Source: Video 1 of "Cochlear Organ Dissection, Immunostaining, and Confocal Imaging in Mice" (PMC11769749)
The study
The paper is a methods protocol for dissecting, immunostaining and imaging the mouse cochlea (E18.5 to P2). It describes no worm and no touch experiment, so it should not be used to interpret this movie.

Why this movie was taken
Not stated. The frames show one slender, worm-like animal (it looks like a nematode, possibly C. elegans, but nothing says so) in greyscale on a pale background, in a single panel. The printed label is "Harsh Touch", which suggests a touch-response test. Genotype, treatment, the way touch was delivered and its time are unknown. No fluorescent marker is indicated. The printed clock runs from 00:00 to 02:27, probably minutes:seconds, with about 148 distinct frames, so about one per second. Scale bar 0.5 mm.

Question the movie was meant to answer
Not stated; presumably, how does the animal behave over the recording in a harsh touch test?

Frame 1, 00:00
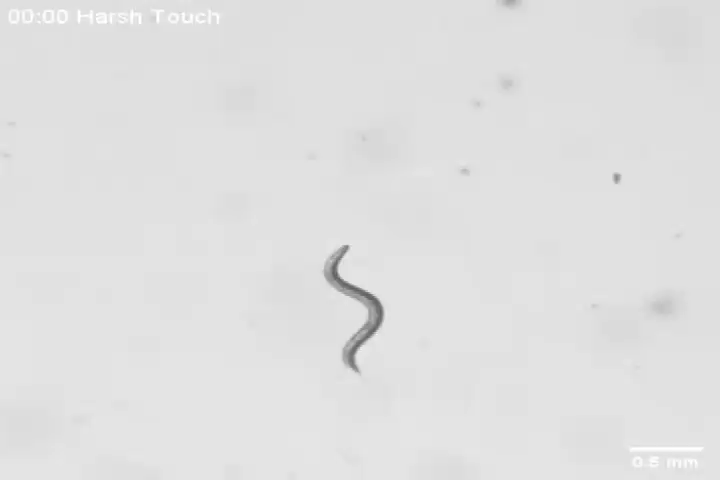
This is a single slender worm, probably a nematode and possibly *C. elegans*; its length along the body, a little over 1 mm, would suit an adult of that species. Nematodes have longitudinal muscle just inside a flexible cuticle, working against internal pressure. In *C. elegans*, motor neurons excite muscle on one side while inhibiting the other, and the resulting bends travel along the body. Waves running from head to tail drive it forward, and reversing their direction drives it backward.

"Harsh touch" suggests a test of the escape circuit. In *C. elegans*, strong mechanical force excites sensory neurons such as PVD, partly distinct from the gentle-touch cells. Interneurons, including AVA for backward and PVC for forward movement, then select an escape direction, typically away from the touched end.

Here the worm holds a smooth S-shape, with opposite bends along the body, so its muscles are probably contracting in the alternating pattern used for crawling rather than lying slack. One still cannot show whether the wave is moving or which way. The more finely pointed lower end may be the tail, but that is tentative. No probe is visible, so this may be the state before or after touch.

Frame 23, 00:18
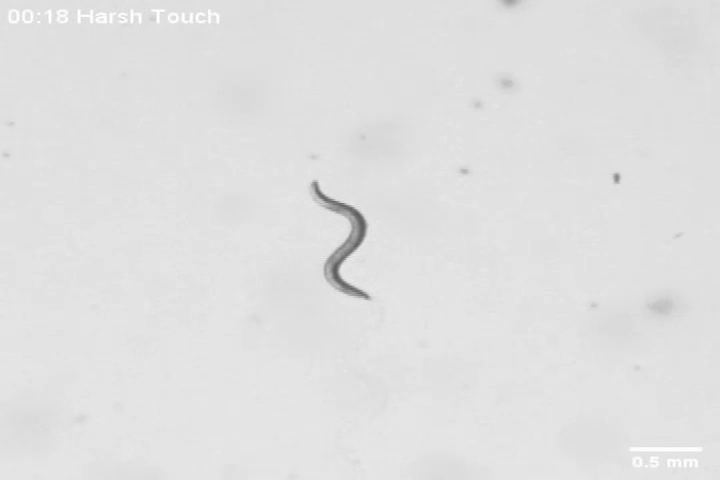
The worm is now clearly crawling: muscle bends start at the leading (upper) end and pass back along the body, pushing it the other way. The bend that began near this end stays almost fixed on the substrate while the body slides through it, reaching the rear half by 00:18 as a new opposite bend forms in front. The rear follows the same path and leaves a faint track, so the animal grips a surface, probably agar, with little slip.

It advances about 0.5 mm in 18 s (about 0.6 mm along its own curved path), roughly one undulation cycle, steadily and with no visible reversal. That is slow for *C. elegans*, perhaps because of food or a low-arousal state. Such sustained travel favours forward movement with the head leading, in *C. elegans* driven by B-type motor neurons under AVB and PVC; a long reversal is not excluded. No probe or sudden acceleration appears, so nothing yet links this crawling to touch.

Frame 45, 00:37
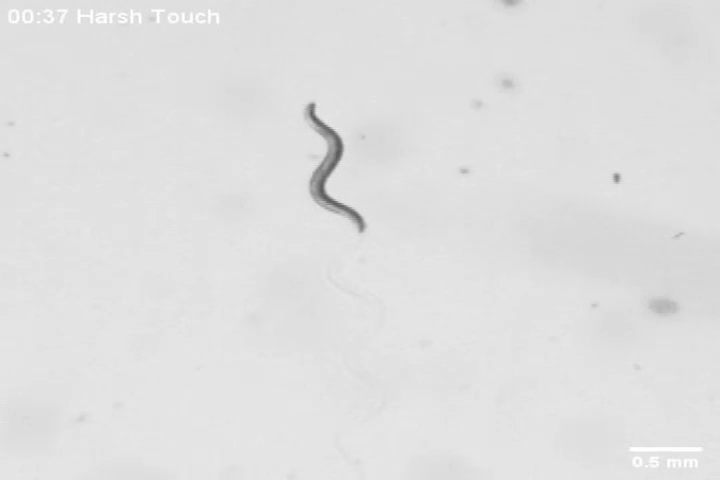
The worm keeps crawling forward, completing about one full undulation: its leading end swings one way, then the other by 00:31, and begins to swing back by 00:37. Each swing becomes a body bend that the rest of the worm slides through; the bend at mid-body at 00:18 is at the tail by 00:37. This fits a bending rhythm started at the front and passed back, in *C. elegans* partly by B-type motor neurons sensing the bend ahead. It also strengthens the case that the upper end is the head.

The worm travels about 0.5 mm in 19 s, matching the earlier pace on average, and its track bends repeat roughly every 0.6 mm. In the last 2 s, however, the tail's advance drops from about 0.03 to about 0.015 mm/s, so the worm is beginning to slow.

A blurred dark wedge appears to the worm's right at 00:37, possibly an out-of-focus touching tool. It has not visibly reached the worm, which does not reverse or speed up, so this crawling probably represents the pre-touch baseline. The slowing may be spontaneous, although a vibration from the approaching tool cannot be excluded.

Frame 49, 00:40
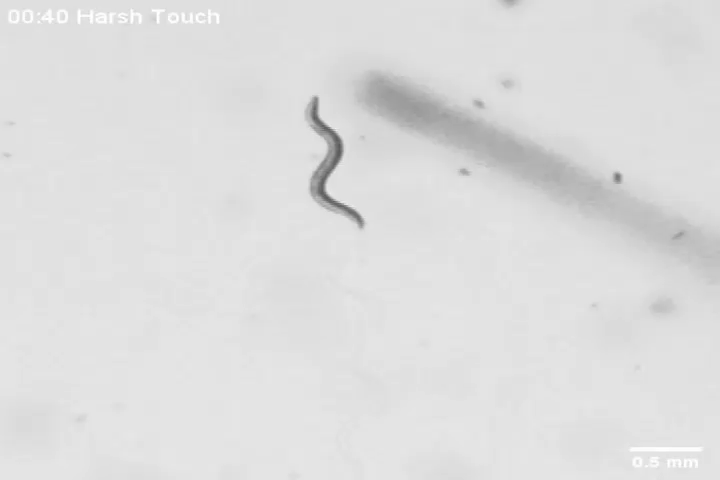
The worm is slowing towards a stop as the touching tool comes near its head, but it shows no escape. Its body bends stay almost fixed on the substrate while the tail advances only about 0.03 mm in 3 s, or 0.01 mm/s, roughly a third of the earlier pace. The head continues the swing that began by 00:37, now slightly toward the tool's side, so this looks like the ongoing crawling rhythm running down rather than avoidance.

The rod leaves view at 00:38, returns at 00:39 and becomes more sharply focused by 00:40, which supports the earlier idea that it is the touching tool, probably being lowered. Its tip is still blurred and appears about 0.3 mm from the head, so contact is not visible, and direct touch is unlikely to explain the slowing. A spontaneous pause, or a vibration caused by the approach, would fit better. In *C. elegans*, harsh-touch neurons respond to strong deformation of the body, so they have probably not yet been driven. If the tool strikes the front half, the usual response would be backing through AVA and A-type motor neurons.

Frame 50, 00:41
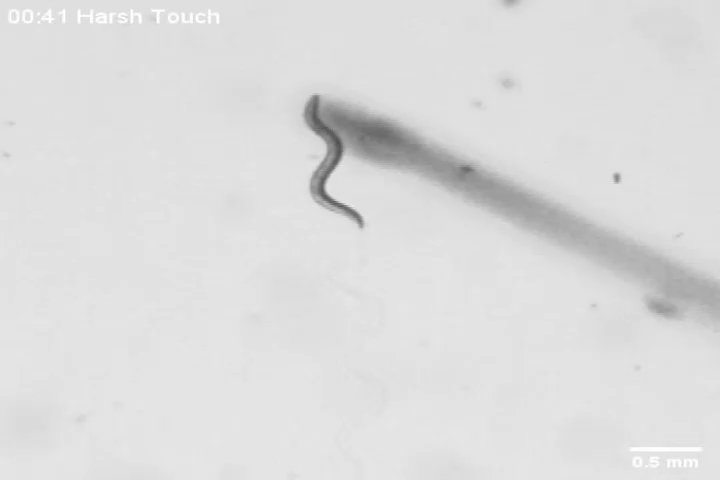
The worm has not yet responded, although the tool has reached its head in this view. Its S-shaped posture is unchanged, with no dent in the body, recoil, sharp head withdrawal or start of backing. Head and tail shift by less than 0.005 mm, so the slowing of the previous seconds has run down almost to a standstill.

The tool's tip now lies against or over the head and neck but is still blurred while the worm is sharp, so it is probably just above the cuticle, and contact is not established. Because the worm was already slowing while the tool was clear of it, this stop probably began without a touch. If the tool has only just landed, a response could still be developing between frames: in *C. elegans*, touch neurons fire within milliseconds, and backing usually follows within about a second.

The aim at the head refines the earlier emphasis on PVD, which mainly covers the body behind the head. FLP, whose dendrites branch through the head, and other anterior touch neurons are likelier detectors here.

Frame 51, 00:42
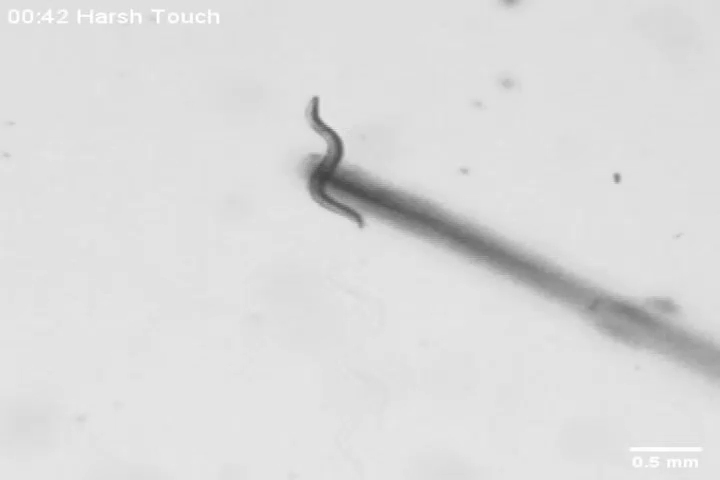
The worm still shows no escape response, although the tool now lies across its body just behind the middle. Its bends keep the same shape and place, and head and tail shift by less than 0.005 mm for a second interval running. Forward crawling has therefore paused, following a slowdown that was under way before the tool reached the animal.

The tool's tip is darker than at 00:41, so it is probably nearer the worm's plane and contact is now more likely. The body shows no clear dent or sideways push, however, so the touch may be just starting, or the tool may still be slightly above.

The previous note's emphasis on FLP and a head touch now looks wrong: the tool probably passed over the head on its way to mid-body. In *C. elegans*, PVD's branches cover this region and detect harsh touch there, alongside gentle-touch neurons. Near the middle, the escape direction is hard to predict, because PVD connects to both AVA (backward) and PVC (forward).

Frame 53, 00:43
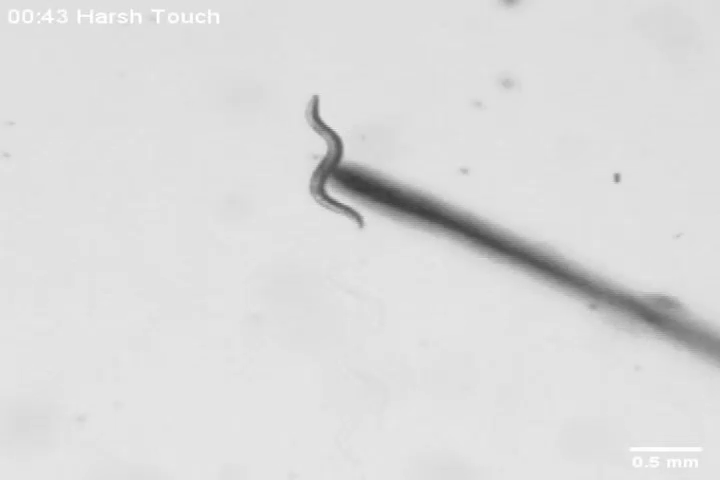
The worm still gives no visible response, while the tool has drawn back about 0.2 mm so that its tip rests beside or just touches the middle of the body. The tool no longer crosses the worm and looks darker and sharper, so it has probably been lowered closer to the worm's level, perhaps to press or prod from the side. The body outline next to the tip is smooth, with no dent or sideways push, and head and tail move by about 0.01 mm at most.

If the tool had already delivered a strong stimulus at 00:42, a *C. elegans* worm would usually be reversing or accelerating by now. The earlier reading that contact had become more likely is therefore weakened: the tool was probably still passing above the body. Harsh-touch neurons such as PVD have probably not been strongly driven yet, although a weak touch, a delayed response or reduced touch sensitivity cannot be excluded. The near-stillness again suggests very slow crawling or a brief pause.

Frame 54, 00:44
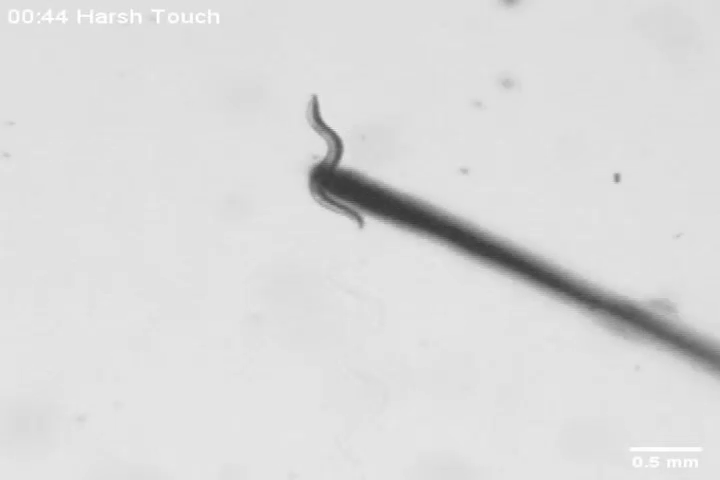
The worm still shows no escape response, although the tool has moved forward about 0.15-0.2 mm and now covers the body at or just behind its middle. The exposed front and rear keep the same bends, and head and tail shift by no more than about 0.01-0.02 mm, so the worm is neither backing nor accelerating.

The tip is darker and better defined than when it crossed the body at 00:42, so this is the strongest candidate for contact so far. It hides the very stretch where a dent would form, however, and the visible body is not pushed aside, so force remains unproven. A downward press could indent the cuticle without displacing the worm.

In *C. elegans*, such indentation opens mechanically gated channels in PVD, including DEG/ENaC channels containing MEC-10. If the press began within this second, the command interneurons may not yet have changed the muscle pattern. Persistent stillness after the tool lifts would point instead to a weak stimulus, a pause or poor touch sensitivity.

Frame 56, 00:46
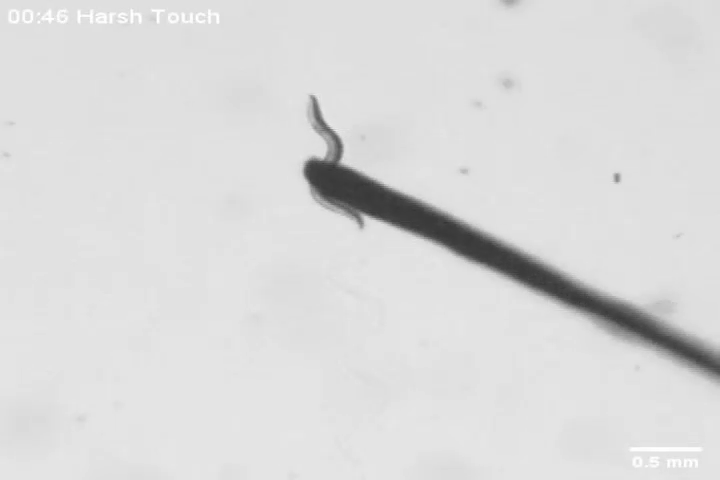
The worm stays stopped and still shows no escape. At its earlier pace it would have advanced about 0.06 mm in these 2 s, but the tail stays in place and the head tip shifts only about 0.02 mm, mostly sideways. The exposed bends are unchanged, so no new wave is visible in either direction.

The tool pushes slightly further across mid-body and its tip is now about as sharp as the worm, making contact more likely than at 00:44. Indentation remains hidden, and the visible body is not dragged aside.

If pressing began by 00:44, normal processing delay is becoming a weaker explanation, since *C. elegans* prodded near mid-body with a wire usually escapes at once (PMC7615967). The tool is unlikely to have caused the stop by pinning the middle, because the worm had already stopped by about 00:41, before the tool lay across mid-body. A pause that began on its own or with the tool's approach, together with weak force or reduced touch sensitivity, fits better; its behaviour once released should help separate these.

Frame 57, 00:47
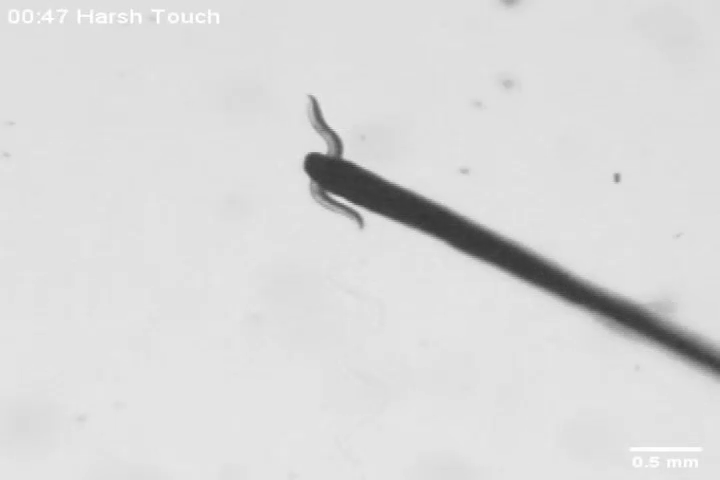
The worm stays almost motionless, with no reversal, sprint or recoil, even as the tool shifts about 0.05 mm toward its head. The tail stays in place and the exposed bends are unchanged, so no wave is travelling in either direction. Only the head tip moves, by about 0.01 mm sideways, in the same direction as in the previous interval. That may be slight residual head-muscle activity, but it is close to the measurement limit.

The tool's shift uncovers more of the rear body, which is smooth, undented and not dragged along. The tool is therefore either sliding lightly over the cuticle or still just above it, which further weakens the pinning idea; a brief press between frames remains possible. Light contact might drive *C. elegans* gentle-touch neurons more than the high-threshold PVD response and so prolong the pause. It did not start the pause, though, because the worm had slowed and stopped before the tool lay on mid-body. A spontaneous pause or weak touch sensitivity remains equally possible.

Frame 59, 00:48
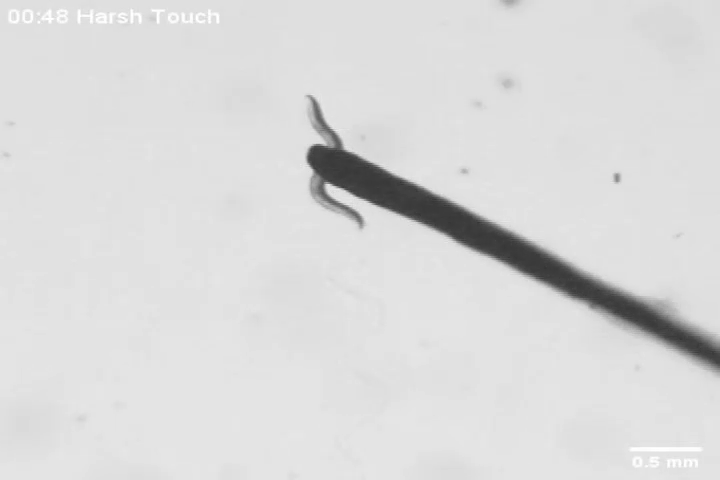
The worm still makes no escape and remains almost stationary, but its head is probably not completely quiet. The head tip shifts another 0.01-0.02 mm sideways, the third small step in the same direction since 00:44, while the tail and rear bends stay in place. A drift this consistent favours weak head-muscle activity, perhaps the start of a slow swing, over measurement error. No bend passes back from it, so the body is producing no thrust.

The tool moves about 0.07 mm further toward the head, now crossing at or just in front of mid-body. The rear body it uncovers is smooth, with no lasting dent, and is not dragged along, again suggesting light sliding or a position just above the cuticle. In *C. elegans*, firm contact here would begin to favour the anterior touch pathway and backing through AVA. No backing is visible, so either the force is still too weak or the worm is poorly responsive.

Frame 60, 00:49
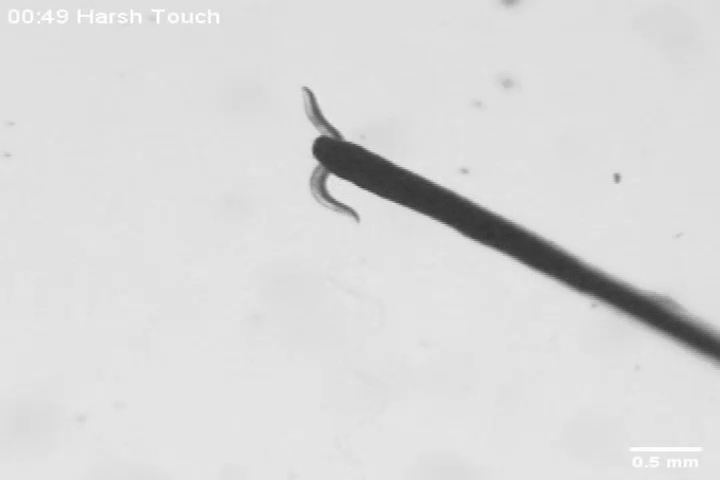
The worm is most likely being carried forward by the tool, which gives the first good evidence that the two are in contact. Head and tail both move forward about 0.05-0.07 mm in 1 s, roughly double the baseline of about 0.03 mm/s, after several seconds of stillness. The tool moves a similar distance in the same direction.

Much of the shift is along the body's own path, as crawling would be. However, the body on both sides of the tool is also pushed about 0.01-0.02 mm sideways off the track it had held for several seconds, and the stretch just ahead of the tool straightens. A worm pushing itself forward would keep to its track, so dragging explains this better, although a muscle-driven burst cannot be excluded.

The tool crosses just in front of mid-body and hides any dent, so the force remains unknown. In *C. elegans*, contact here reaches gentle-touch neurons and harsh-touch neurons such as PVD. Enough mechanical drive for an escape may now be arriving, but this movement need not be that escape.

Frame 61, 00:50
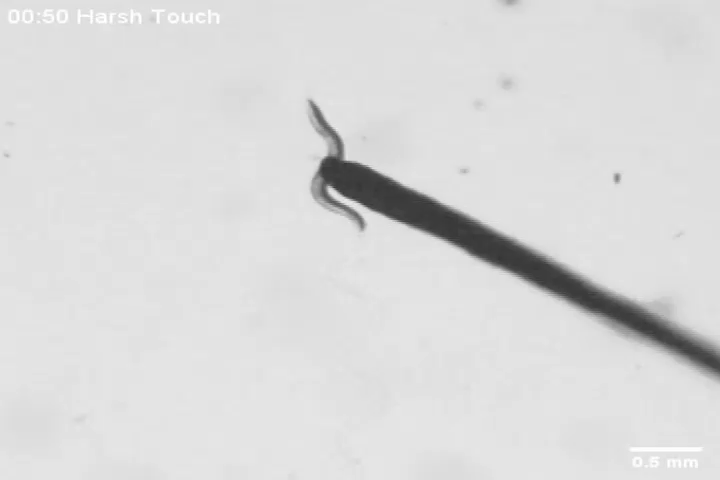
The worm returns to the place it held before the tool moved it, and ends slightly tail-ward of it, so backing may be just starting. Within 1 s the head retreats about 0.1 mm and the tail moves out about 0.07 mm, but the tool also sweeps about 0.15 mm tailward. The body settles back onto the track it occupied at 00:48, which makes most of this movement dragging or elastic rebound; it also confirms that the tool had hold of the worm.

Only the remainder, about 0.02-0.03 mm beyond the 00:48 position, could be the worm's own backward movement, and the tail tip may be starting a small bend. A bend starting at the tail is what a backward wave requires; in *C. elegans*, A-type motor neurons produce it under AVA, which suppresses the forward circuit. Contact just in front of mid-body would favour this choice through the anterior touch neurons. PVD alone is a weaker candidate, since activating it in *C. elegans* speeds worms up more than it reverses them (PMC6435754). Continued backing without the tool would settle this.

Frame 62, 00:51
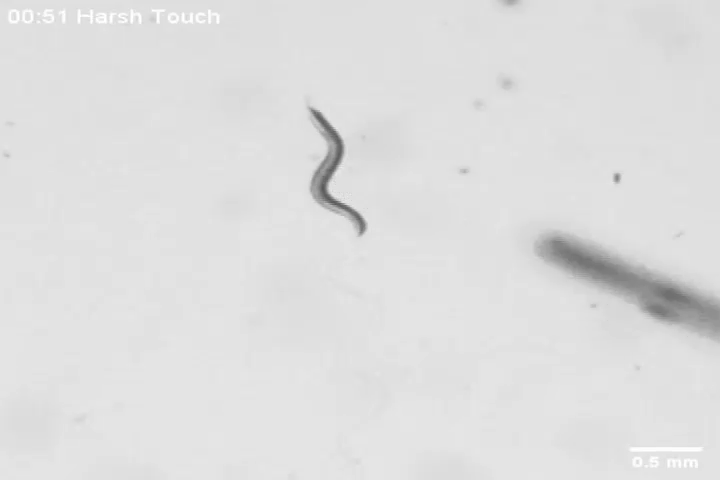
The worm is probably backing under its own muscle power, because it keeps moving tail-first as the tool lifts away. The tail tip advances about 0.04 mm and curls further, deepening the small bend at its end, while the larger bends stay nearly fixed on the substrate. The head appears to retreat by about 0.05 mm, although a faint point where its tip was makes this less certain. The body now lies tail-ward of its 00:48 position at both ends, which rebound from the tool would not explain. This favours a tail-started backward wave, in *C. elegans* driven by AVA and A-type motor neurons, over passive dragging. Some movement may have preceded release, however, and one second cannot show that backing will last.

The newly exposed mid-body is smooth, with no lasting dent or paralysed-looking stretch. An elastic cuticle under internal pressure would recover quickly, so this does not tell how hard the contact was.

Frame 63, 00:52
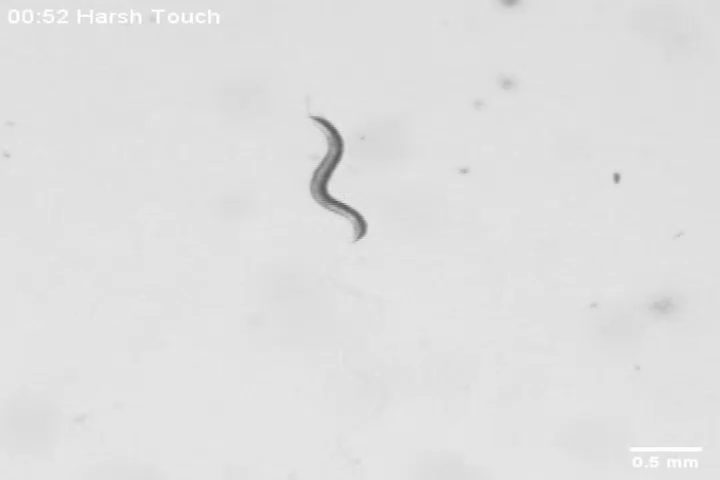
The worm is now clearly backing under its own power: it keeps moving tail-first with the tool completely out of view. Its head retreats about 0.08 mm in 1 s and its tail moves out by about 0.05 mm, roughly twice the earlier forward pace. The larger bends stay nearly fixed on the substrate. The bend that began at the tail tip is now a full curve, with the tip swung past its apex, so a wave is starting at the rear and the body is sliding through it.

The faint point seen ahead of the head at 00:51 stayed behind, so it was probably a track left by the head rather than the head itself. Passive dragging is largely ruled out for this interval. The timing, within about 2-3 s of the tool visibly moving the body, and the raised speed favour a touch-evoked reversal, in *C. elegans* sustained by AVA driving A-type motor neurons, though a spontaneous reversal remains possible. It outlasts the tool, as expected if command-neuron activity persists.

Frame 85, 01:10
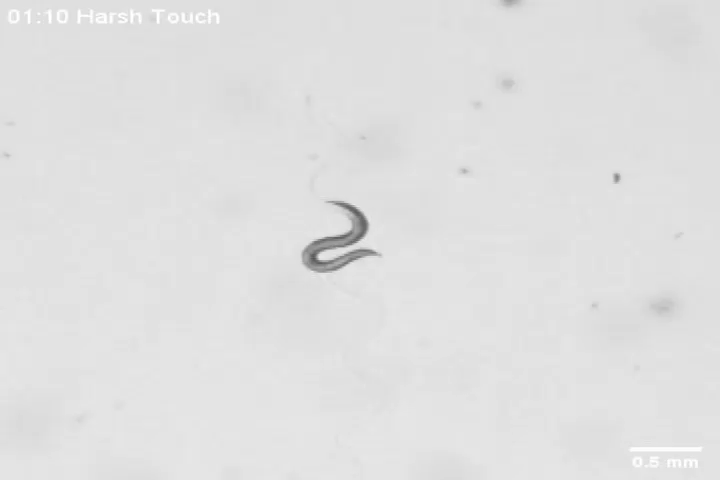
The worm sustains its backing for the whole 18 s without the tool, so a lasting backward motor state has replaced forward crawling. New bends keep starting at the tail and moving toward the head relative to the body: the bend at the tail at 00:52 now lies in the front half, and a second, opposite one formed behind it by 01:01. They stay nearly fixed on the substrate while the head retraces the body's path for about 0.7 mm, roughly one undulation cycle.

Speed falls from about 0.05 mm/s to about 0.035, close to the pre-touch pace, so the initial drive is probably fading. The second bend is almost a hairpin and redirects the retreat; because it began at the tail, it is not the head-led omega turn that often follows reversals in *C. elegans*.

There, a whole gentle-touch escape, with backing and turn, takes about 10 s (PMC3614513), so this one suggests prolonged AVA activity or weak return to the forward circuit. Alternatively, the ends are misassigned and this is forward escape. Both ends taper similarly, so taper cannot decide between these.

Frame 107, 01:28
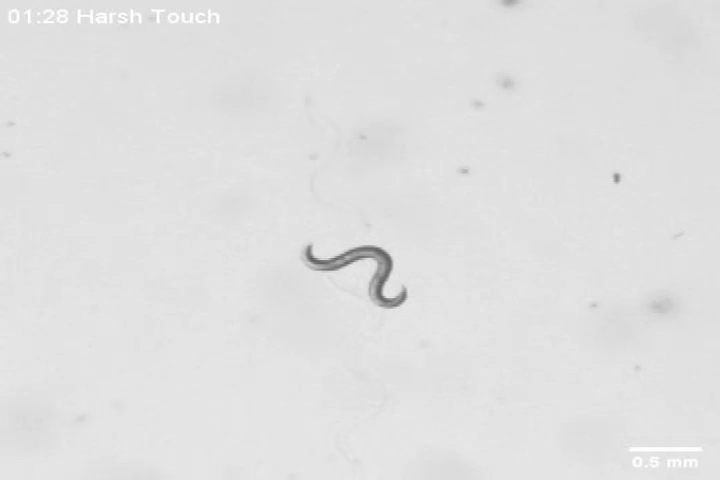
The worm is still travelling tail-first, about 38 s after the switch at 00:50, so the touch is followed by a stable change of motor state rather than a brief withdrawal. Alternating bends still start at the tail: one forms by 01:16 and lies near mid-body by 01:28, when an opposite bend is curling the tail. The hairpin stays fixed on the substrate while the body slides through it, leaving only the head there. The worm covers about 0.65 mm in 18 s, roughly one undulation, at just over 0.035 mm/s. The earlier decline has levelled off close to the pre-touch pace, so what persists is the direction, not the raised speed.

In *C. elegans*, this would require AVA and A-type motor neurons to stay dominant unusually long. Loss of the neuropeptide FLP-18, for example, makes AVA activity and reversals last longer (PMC5965667). The previous note's alternative, swapped ends, does not remove the puzzle: the long pre-touch crawl would then have been backward. Either way, this worm sustains an unusually long backward run, possibly reflecting an altered locomotor circuit.

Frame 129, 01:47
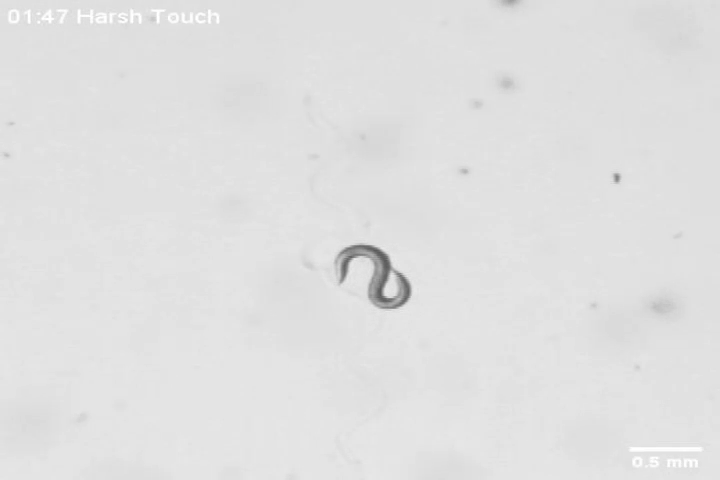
The worm ends its long backward run and switches back to forward crawling, so the touch-associated motor state has relaxed. Backing slows first: the tail advances about 0.08 mm from 01:32 to 01:34, but only about 0.02 mm from 01:37 to 01:41. By 01:43 both ends have changed direction. The tail slips about 0.15 mm back around its loop by 01:47, at roughly the slow pre-touch pace, while the head swings into a new bend off its old track, redirecting travel. In *C. elegans*, this fits falling AVA and A-type activity, with AVB and B-type motor neurons taking over.

The tail had curled until its tip met mid-body just before the stall. Self-contact may have blocked further backing or excited posterior touch neurons that favour forward movement, but spontaneous decay is equally possible.

Recovery after nearly 50 s weakens the earlier suggestion that the forward circuit cannot retake control; delayed switching fits better. Head identity remains provisional.

